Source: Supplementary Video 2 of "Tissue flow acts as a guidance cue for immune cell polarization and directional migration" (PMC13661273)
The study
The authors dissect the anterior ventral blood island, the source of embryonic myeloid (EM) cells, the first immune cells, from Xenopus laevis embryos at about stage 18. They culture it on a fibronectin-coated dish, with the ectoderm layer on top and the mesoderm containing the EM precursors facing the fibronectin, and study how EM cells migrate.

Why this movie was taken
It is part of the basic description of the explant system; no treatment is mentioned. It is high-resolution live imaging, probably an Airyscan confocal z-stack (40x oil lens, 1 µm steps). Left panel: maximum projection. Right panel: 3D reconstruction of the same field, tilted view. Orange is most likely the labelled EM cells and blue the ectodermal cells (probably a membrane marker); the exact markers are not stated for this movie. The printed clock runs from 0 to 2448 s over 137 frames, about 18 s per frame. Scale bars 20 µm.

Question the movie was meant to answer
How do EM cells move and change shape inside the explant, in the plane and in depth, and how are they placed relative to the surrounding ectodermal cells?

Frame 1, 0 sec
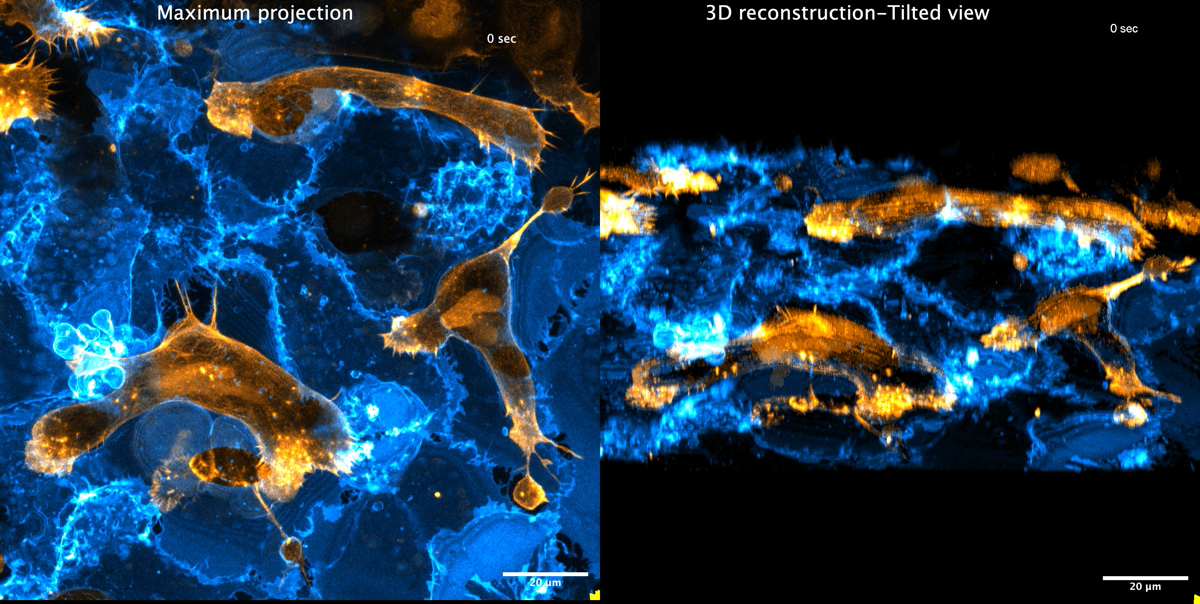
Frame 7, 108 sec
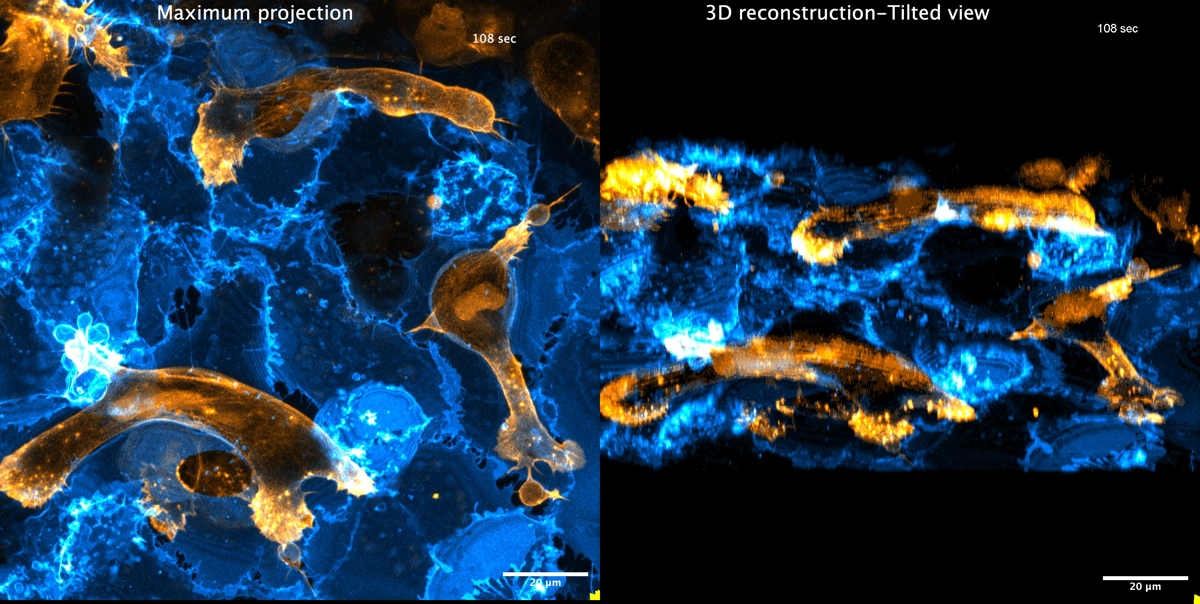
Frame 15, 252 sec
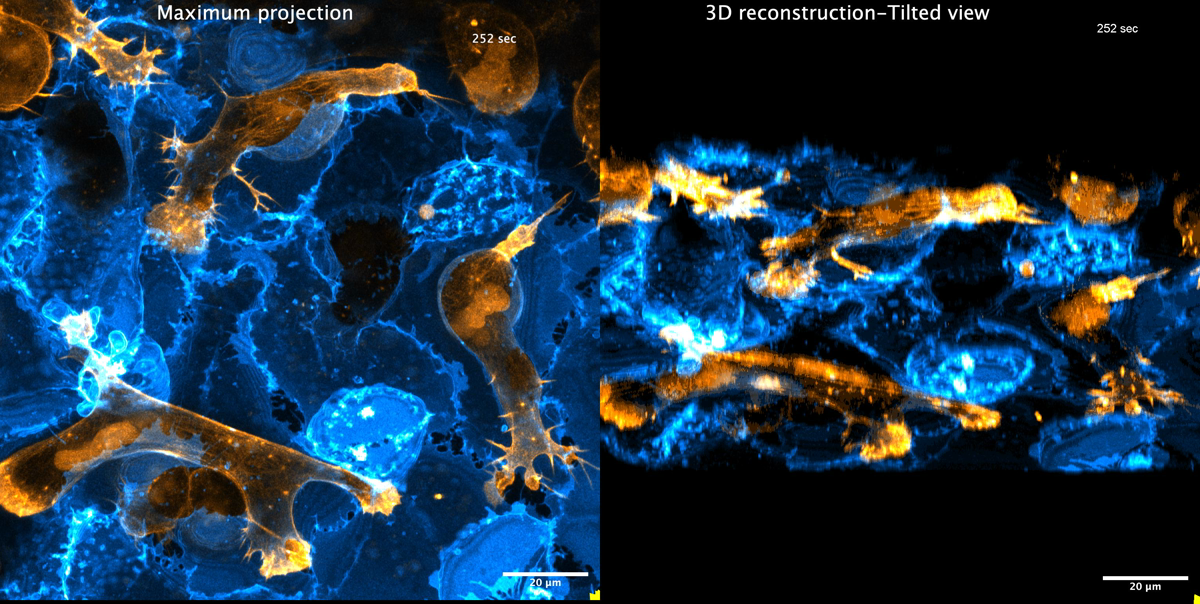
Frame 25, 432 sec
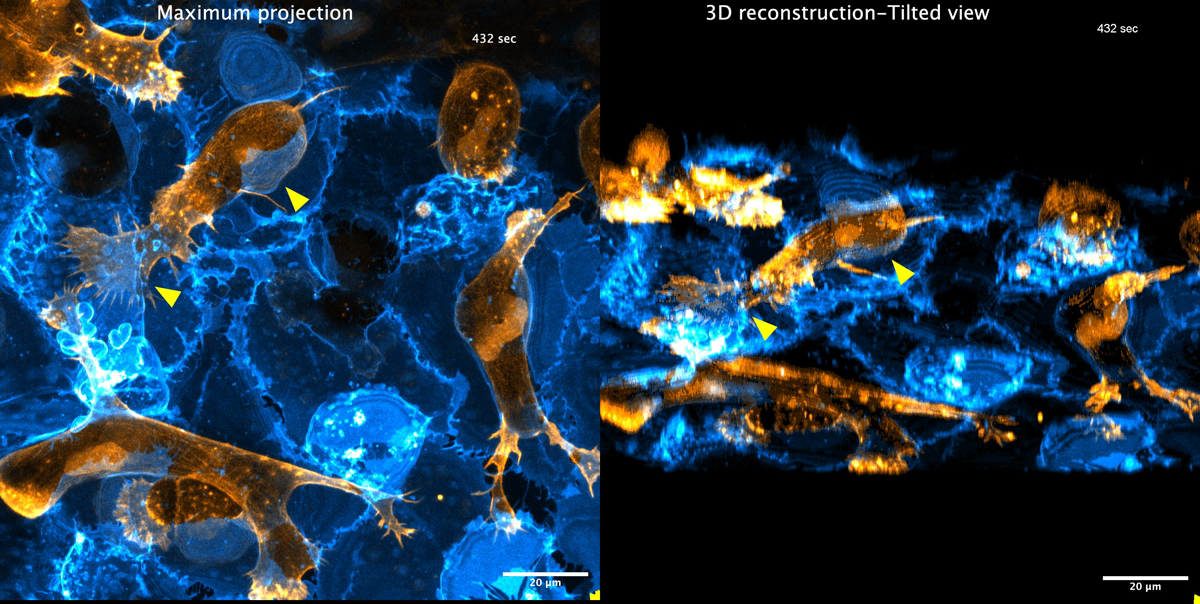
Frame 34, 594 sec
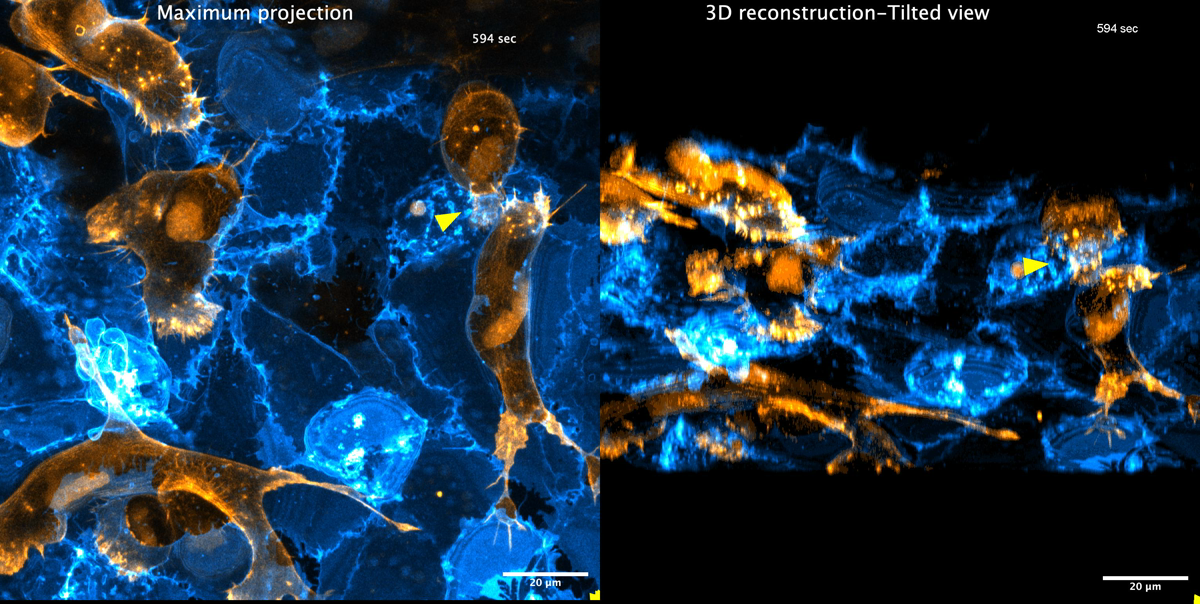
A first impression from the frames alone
Some apparent holes in the ectoderm may be unlabelled or weakly labelled migrating cells. Seen: the mid-field dark area sharpens into an oval (frames 32-59), then gains a pale, membrane-bounded envelope beside its dark part (frames 59-90), the same pattern shown by labelled EM cells partly overlapped by ectoderm. It changes shape and shifts toward the lower ectodermal cell through the movie. Very faint EM-like specks and a faint process or fringe lie near it early (frames 8-34). The second dark round body keeps its shape while the blunt-fronted cell passes around it. Inference: these are mosaic-negative EM or other mesodermal cells, not voids. If so, EM cells manoeuvre among invisible neighbours, and some unexplained turns, notches and reversals could be contacts with them. Real fluid gaps that drift remain possible.

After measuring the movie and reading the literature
Two dark "holes" are faintly labelled crawling cells
Two of two dark patches named as possible gaps in this frog skin-cell sheet turned out to be crawling, faintly labelled cells, because brightening the orange channel shows a nucleus, cell edges and moving protrusions in each; other dark patches in the same film hold no such signal.

Immune precursors (EM cells, orange) crawl beneath and between ectodermal cells (blue). The first reader suspected that two dark bodies, in mid-field (A) and at the left (C), are hidden cells rather than holes. Both are: 2 of 2, in one movie. Which cell type they are could not be tested, because there is no lineage marker or ubiquitous nuclear label.

Stretching the orange channel shows a faint cell in each, with a nucleus, granules, a rim and ruffles reaching beyond the dark area. The nucleus exceeds its surrounding ring in 13 of 13 sampled frames for A, one marginal, and 17 of 18 for C. The pale envelope is the rest of cell A, overlapped by blue.

The film contains its own negative control. Where a bright cell withdraws, a lobed gap opens; its orange level is 1.3-1.7, against 9-10 in hole A in the same frames. Ectoderm has a median of 2, and bright cells read 100-120 on the display. A wider census limits the claim: several other dark areas read only 1.4-2.4, and are weakly blue ectoderm or gaps, not cells. Hole A itself fades to about 5 late.

A moves about 80 um in 35 min while ectoderm drifts about 2 um; a control with a known shift shows that this drift is slightly underestimated, too little to matter. C, said to keep its shape, changes from elongated to spread, round and lobed, and its nucleus ranges over about 28 um but only 10 um net.

Mosaic inheritance of the label is the likeliest cause, as two C1 blastomeres are injected at the 32-cell stage and EM brightness varies in Videos 3 and 20. This cause and the EM identity are inferred. Other mesoderm is the main rival, more so for C; for A the paper's statement that mesoderm stays central counts against it. None of four other movies opened can repeat the test.

The paper knows the general problem: it controls for unlabelled EM cells in one count, and in review cites labelled or unlabelled neighbours. No passage found points to these cells; its figures were unavailable. Negative-contrast detection of unlabelled cells is established. What is left is an identification of two cells.

Whether faint cells make bright ones turn is untested: C touches bright-cell masks in 18 of 18 frames, but edge blur forces that result. Ectodermal flow was measured from labelled ectodermal nuclei, so faint EM cells should not corrupt it (inference). The finding is real but ordinary.

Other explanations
1. Fluid gaps or tears (A, C). Against: nucleus in both; true gap reads 1.3-1.7. About 1%. True for some other dark areas: the first reader's caution holds for those.
2. Bleed-through from blue or blur from bright cells. Against: orange is highest where blue is lowest; ectoderm median 2; sharp nucleus with its own motion. For: blur raises values close to bright cells. About 1% as full explanation.
3. Other weakly labelled mesoderm. For: a strip of weakly labelled nuclei along the top edge; C's small net movement. Against: A crawls 80 um, while the paper says mesoderm is less motile and stays central. A 10%, C 18%.
4. Ectodermal cell without membrane label. Against: crawling and ruffling beneath ectoderm. About 2%. Weakly blue ectoderm does explain other dark areas reading near 2.
5. Contacts with A or C cause turns of bright cells. Untested. C touches bright-cell masks in 18 of 18 frames, but halo blur forces this result and there is no contact-free comparison.

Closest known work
Nearest: PMC13661273 (source, opened): already says unlabelled EM cells exist and can matter. Left as new: only that 2 of 2 named dark bodies in Video 2 are such faint cells.
PMC8341626 (opened): unlabelled cells are invisible among labelled ones and can be seen by negative contrast. Same principle; there interstitial dye in mouse marrow and lymph node, here ectodermal membrane in a frog explant, with weak positive label.
PMC10902105 (search result only, not opened): shadow imaging in neuroscience.
PMC4398973 (search result only, not opened): Drosophila hemocytes repel on contact; shown there, untested here.

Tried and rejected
First C nucleus track locked onto granules; replaced by hand-seeded positions. First gap intensities (15-35 and 23.5) were contaminated by bright margins; replaced by a check. First drift windows gave up to 75 px where they followed passing cells; replaced by a check. Threshold masks leaked into halos, so areas and contact distances are not used. Free-cell count in Video 3 (21 of 35 without magenta) mixed in debris and is not evidence. Video 8 has myosin and nuclear labels but no ectodermal membrane channel, so it cannot test the point; nor can Video 26.

